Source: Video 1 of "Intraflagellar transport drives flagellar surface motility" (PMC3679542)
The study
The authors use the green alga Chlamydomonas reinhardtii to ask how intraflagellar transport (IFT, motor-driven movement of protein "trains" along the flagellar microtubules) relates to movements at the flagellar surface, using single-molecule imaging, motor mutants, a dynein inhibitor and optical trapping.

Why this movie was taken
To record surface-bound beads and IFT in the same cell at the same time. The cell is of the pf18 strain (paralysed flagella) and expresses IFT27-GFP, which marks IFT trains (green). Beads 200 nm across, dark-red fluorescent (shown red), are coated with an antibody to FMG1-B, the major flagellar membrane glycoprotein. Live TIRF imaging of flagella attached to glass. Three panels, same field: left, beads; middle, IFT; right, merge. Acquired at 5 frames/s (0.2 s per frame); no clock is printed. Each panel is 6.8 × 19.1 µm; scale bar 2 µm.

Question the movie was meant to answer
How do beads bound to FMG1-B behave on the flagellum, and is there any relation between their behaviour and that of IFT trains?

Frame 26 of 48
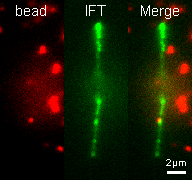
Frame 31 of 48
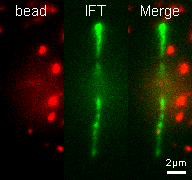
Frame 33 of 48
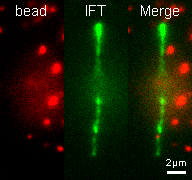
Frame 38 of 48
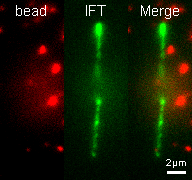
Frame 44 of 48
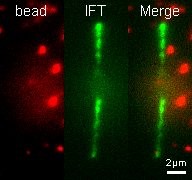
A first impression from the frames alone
The bead speeds up as it leaves the bright IFT27 spot behind. Seen: until about frame 30 the bead moves near 1 µm/s next to a bright IFT27 spot. From frame 31 the brightest nearby IFT27 signal lies behind it and makes little net progress through about frame 35, while the bead continues at about 1.4 µm/s with only faint signal near it. Inference: the bead may have passed to a faint, faster train, been released from a stalled or heavier one, or be drawn by motors carrying little IFT27. Merging trains and dimming away from the glass could produce the same picture.

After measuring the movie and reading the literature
Bead and its train speed up together
In the one bead run filmed, the bead does speed up by about a third, but a faint transport train appears to stay just ahead of it and speed up too, so the bright spot left behind is most likely other trains crossing.

Limits first: this is one bead on one outward run. No other movie of the paper is described as having beads, so repetition cannot be tested, and nothing labels kinesin-2 or marks a single train.

The first reader proposed that a bead leaves its bright IFT train and then runs faster on little or no IFT27. The speed-up is real: 1.04 µm/s in frames 23-29, 1.41 µm/s in frames 30-38, with a sharp break at frame 29. Masking clipped pixels gives the same speeds. A bright green signal does lie behind the bead and makes little progress in frames 33-36.

The bead did not clearly leave a train. Splitting the kymograph by direction shows an anterograde train at or just ahead of the bead, a second one about 0.7 µm behind, and a retrograde train that passes the bead near frame 32 and meets the follower at about frames 33-35. The nearly static spot is most likely that overlap (inference). A peak lies beside the bead in 8 of 9 early and 8 of 8 late frames. Traces that ignore the bead follow one track to the tip in 6 of 6 settings, and backward traces return to its start in 8 of 8. That track speeds up from about 1.1 to about 1.55 µm/s, and its lead over the bead grows without a jump.

Several tests are weaker. Two of 29 time-shifted paths match the late peak count and one of 29 beats the early count; the ridge score is exceeded by 2 of 31 shifts; 6 of 200 frame-shuffled kymographs give an equal ridge; and traces begun 4-8 px ahead snap onto this train. A hand-over to a second faint train therefore keeps about 10%.

The fading is largely shared by the bead's own red light, and bleed-through is excluded in 10 of 10 parked frames.

The paper already plots this run. Fig. 1B shows the bead (correlation 0.999 with my track), the train just ahead almost to the tip, and both curves steepening; the authors quote only means. Its time axis looks compressed twofold against the legend and Fig. 1A (inference). Bead-train offsets up to 0.5 µm are reported for larger, trapped beads.

The cause of the speed-up is untested. Two of two unloaded trains do not accelerate in that zone. Reduced drag or attachment is plausible, as bead load slows trains by 10-30%; chance variation is equally allowed. Verdict: real acceleration, cause misread, already plotted, low interest.

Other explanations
Handed to a second, faster faint train (about 10%). FOR: sharp break at frame 29; faint distal signal; shifted-path tests not fully specific. AGAINST: no jump in the lead at frames 28-32 (0.16, 0.19, 0.18, 0.22, 0.23 µm); continuous traces both ways; the next behind peak is 6-8 px away.

Released from a stalled or heavy train (about 4%). FOR: a bright spot stays behind. AGAINST: that peak was already 4-7 px behind in frames 27-30 while the bead had its own peak.

Motors carrying little IFT27 (about 3%). FOR: dim green distally. AGAINST: an IFT27 peak within -1 to +3 px in 8 of 8 distal frames, and the bead dims there too.

Collision or tug-of-war as cause of the speed change (about 5%, alongside any of the above). FOR: retrograde trains cross near frames 25-26 and 32, and there is a dip to 0.83 µm/s at about frame 27. AGAINST: the slow phase starts at 22 and the change at 29 matches neither crossing.

Ordinary within-run variation of speed (not excluded, compatible with the main explanation). In Video 4, 0 µM, 3 of 17 automatic traces speed up 1.33-fold or more and 4 of 17 fall to 0.75-fold or less, but several of these are probably trace switching.

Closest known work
PMC3679542 (opened, source) is the nearest: same bead and same train co-moving, already plotted. What is left is only that speed changes within this one run, which the passages read do not discuss.

PMC5662288 (opened, passages): pf18 IFT27-GFP trains, 2.1 ± 0.4 µm/s (s.d.) anterograde, without significant pauses; no beads.

PMC11770126 (opened, passages): opposite trains are sorted to different tubules and pass without collision in wild type; stop-and-go at crossings in VashL mutants. Fits crossing trains here; no beads.

Not opened: PMC12021028 (FMG1B structure and adhesion), PMC11148470 (IFT speed in Leishmania).

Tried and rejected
Position as sole cause: not supported by 2 of 2 unloaded trains.
Bleed-through: rejected, 10 of 10 parked frames.
Saturation bias in bead speed: rejected.
Repeated frames: none.
Tests only partly in favour: time-shifted paths, frame-shuffle (6 of 200 as high), trace attraction from starts 4-8 px ahead.
Video 4 baseline: automatic traces partly unreliable.
First direction-filter script failed and was rerun.
Literature searches, titles and abstracts only, gave nothing on within-run speed change of bead-loaded trains.

